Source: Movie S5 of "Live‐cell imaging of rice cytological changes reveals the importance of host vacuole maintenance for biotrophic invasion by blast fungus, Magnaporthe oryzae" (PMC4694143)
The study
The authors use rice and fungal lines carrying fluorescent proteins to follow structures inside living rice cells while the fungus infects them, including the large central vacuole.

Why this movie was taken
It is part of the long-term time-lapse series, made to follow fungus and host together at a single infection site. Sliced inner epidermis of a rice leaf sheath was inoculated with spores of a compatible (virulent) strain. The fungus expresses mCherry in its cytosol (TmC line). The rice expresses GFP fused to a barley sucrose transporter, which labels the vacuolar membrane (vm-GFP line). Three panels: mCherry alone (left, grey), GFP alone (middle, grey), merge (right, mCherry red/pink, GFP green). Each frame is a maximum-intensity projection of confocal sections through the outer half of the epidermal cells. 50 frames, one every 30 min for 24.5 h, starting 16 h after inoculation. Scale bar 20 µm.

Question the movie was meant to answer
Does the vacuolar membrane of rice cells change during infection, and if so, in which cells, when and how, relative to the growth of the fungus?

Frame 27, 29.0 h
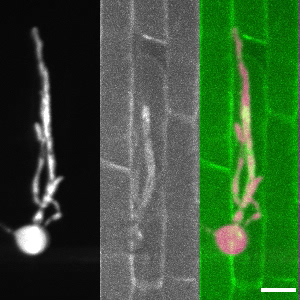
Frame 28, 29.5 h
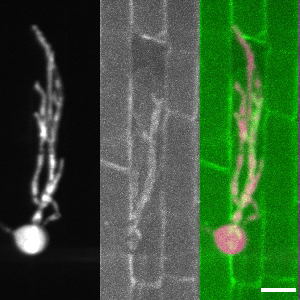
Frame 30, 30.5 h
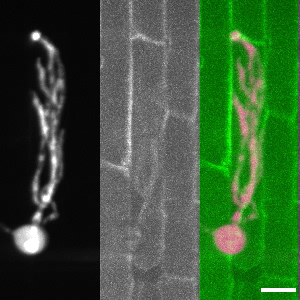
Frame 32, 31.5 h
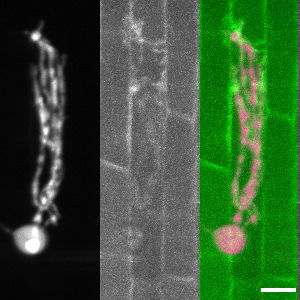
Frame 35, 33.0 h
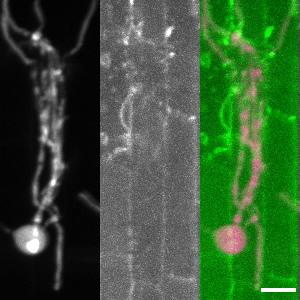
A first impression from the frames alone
Only one of two neighbours on the same wall brightens its tonoplast, before any hypha is seen in it. Seen: between 30 and 30.5 h tonoplast GFP along the side wall roughly doubles for exactly the length of one neighbour and ends in a fold at that neighbour's end wall. The next cell in the same file borders the same failing cell and does not brighten. Hyphae are seen in the bright neighbour only from 31.5 h. Inference: simple bulging of turgid neighbours into a cell that has lost pressure predicts a response in both, so a signal or contact specific to this neighbour is more likely. It touches the corner where the fungal tip is swollen. A local bulge, folding tonoplast or gathered cytoplasm along the wall remains possible.

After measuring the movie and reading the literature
One neighbour's vacuole edge brightens as cell dies
In the one movie that can show it, as the vacuole of the first infected rice cell collapses, the vacuole-membrane line along its shared wall with one of four side neighbours doubles for a single frame, an hour before fungus is visible in that neighbour; the cause, and even which cell owns the extra membrane, is untested.

What cannot be tested comes first. There is one tonoplast movie, one collapse event, no depth data and no way to label one cell's membrane. Cause and ownership therefore stay open.

What is seen: between 30.0 and 30.5 h the signal along the upper-left wall of the first invaded cell doubles (198 to 399; 178 to 378), 6-9 times normal frame-to-frame variation, then falls to about 300. Unrelated walls and the appressorium are stable. Fungal mCherry in that neighbour is first detected at 31.5 h. The next cell in the same file drops (257 to 32). So the first reader's contrast along that wall is real.

The wider claim is not. Clear brightening occurs in 1 of 4 side neighbours. The upper-right neighbour rises from 40 to 126, about its earlier level; the lower-right rises in some patches and not others; the top neighbour, also invaded, falls at this moment. Of three far-end cells that later lose their vacuoles, one brightens clearly. The bright stretch is not the neighbour's full length: the cell continues past the first cell's end wall and is unchanged there. The peak is one frame and about 1.6 times the older baseline.

Ownership leans to the neighbour because the line folds into its corner and later becomes a loop on its side. Line position is weak evidence: a control stretch above shifted by a similar amount, before the step. Haze returning to the first cell's far end in the same frame allows some first-cell membrane.

A loss of pressure in the first cell is my leading explanation: its membrane vanishes from lower walls and its far end wall moves 2-4 px inward. But no side-wall bowing was found. A signal to the next victim, an undetected peg, and first-cell membrane remain possible. The reader's argument that bulging predicts equal responses is weak, since the lower neighbour lies far from the moving end; place and fate cannot be separated here.

Cytosol movies S2 and S3 give no clean repeat: left walls do not rise after collapse, right walls do at times, with nuclei there.

Fig. 5B omits the peak frame and leaves the bright wall unmarked at 31 hpi; the text I read does not mention it. Fig. 2C shows strong outlines on both sides, against a one-neighbour rule. Later papers order rupture, death and spread. Gathering of cytoplasm at contact and responses beside wounds are known kinds. A real, single, unreported detail with an untested cause.

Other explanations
(a) Extra membrane is the first cell's own, its vacuole remnant against the wall: about 20%. For: haze returns to the first cell's dark far end in the same frame (87.8->98.4); dark wedge in the first cell starts just below the line's end; later blob leans into the first cell; right-wall rise shifts toward the first cell (x 66.6->64.8). Against: corner fold and later loop on the neighbour's side.
(b) Response specific to cells about to be invaded (signal or tip contact): about 15%. For: the clear responder is later invaded and the swollen tip is at its corner (x about 35, wall x 31); lower-left falls and survives. Against: of 3 far-end cells that later lose vacuoles, 1 clear, 1 ambiguous, 1 (top) falls; lower-right, which survives, rises in patches; place and fate are confounded.
(c) Hidden peg already in the neighbour: about 20%. For: tip at the corner from 29.5-30 h, hyphae visible 1 h later. Against: brightening runs ~110 px along the wall and is flat at y0-20.
(d) Local focus or wall tilt without biology: about 5%. Unrelated walls are stable, but there is no depth data.

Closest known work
Nearest opened: PMC4694143 (source): same movie and collapse sequence; new is only the one-event brightening before visible entry.
PMC8248803 (passages opened): vacuole rupture coincides with first-cell death, spread follows; passages read do not describe neighbour tonoplasts.
PMC4802709 (passages opened): shrunken or ruptured vacuoles in dying or wounded rice cells, signal contained in the affected cell; neighbour response not described in passages read.
PMC2435237 (abstract and one passage): pressing an Arabidopsis epidermal cell gathers cytoplasm and endomembranes at the contact; different trigger, not a wall shared with a dying cell.
PMC1087855 (search abstract only): GFP-Nit1 aggregates in cells abutting a wound; different marker.
PMC1190192 (search abstract only): tonoplast architecture in osmotic stress.

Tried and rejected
Tests the claim needs and cannot get here: single-cell tonoplast label (ownership), z-stack (tilt or focus), faster frames, a wounded uninvaded control, a second tonoplast movie. Came out against: specificity (upper-right rises, lower-right rises in patches, top neighbour falls); position as proof of ownership (control segment shifts too); U2 signal before the step (198-247) equals the two-membrane baseline, so 'neighbour-only' is not secure there; side-wall bowing not found. Rejected: global focus, gain, drift, saturation, duplicate frames. Cytosol proxies: S3 left wall 597 before collapse is the first cell's own cytosol; after it 234-287, no rise. S3 right wall y245-280 rises 173->229->359 and y150-215 139->195->201 at frames 27-29; S2 right wall 96->314 at frames 50-54. Nuclei lie on or pass these walls, so these neither support nor exclude a response. A right-wall integral at y122-170 (-145 to -26) is unusable because hyphal halo enters its background. S1 and S4 decoded, not measured (no usable plant label).

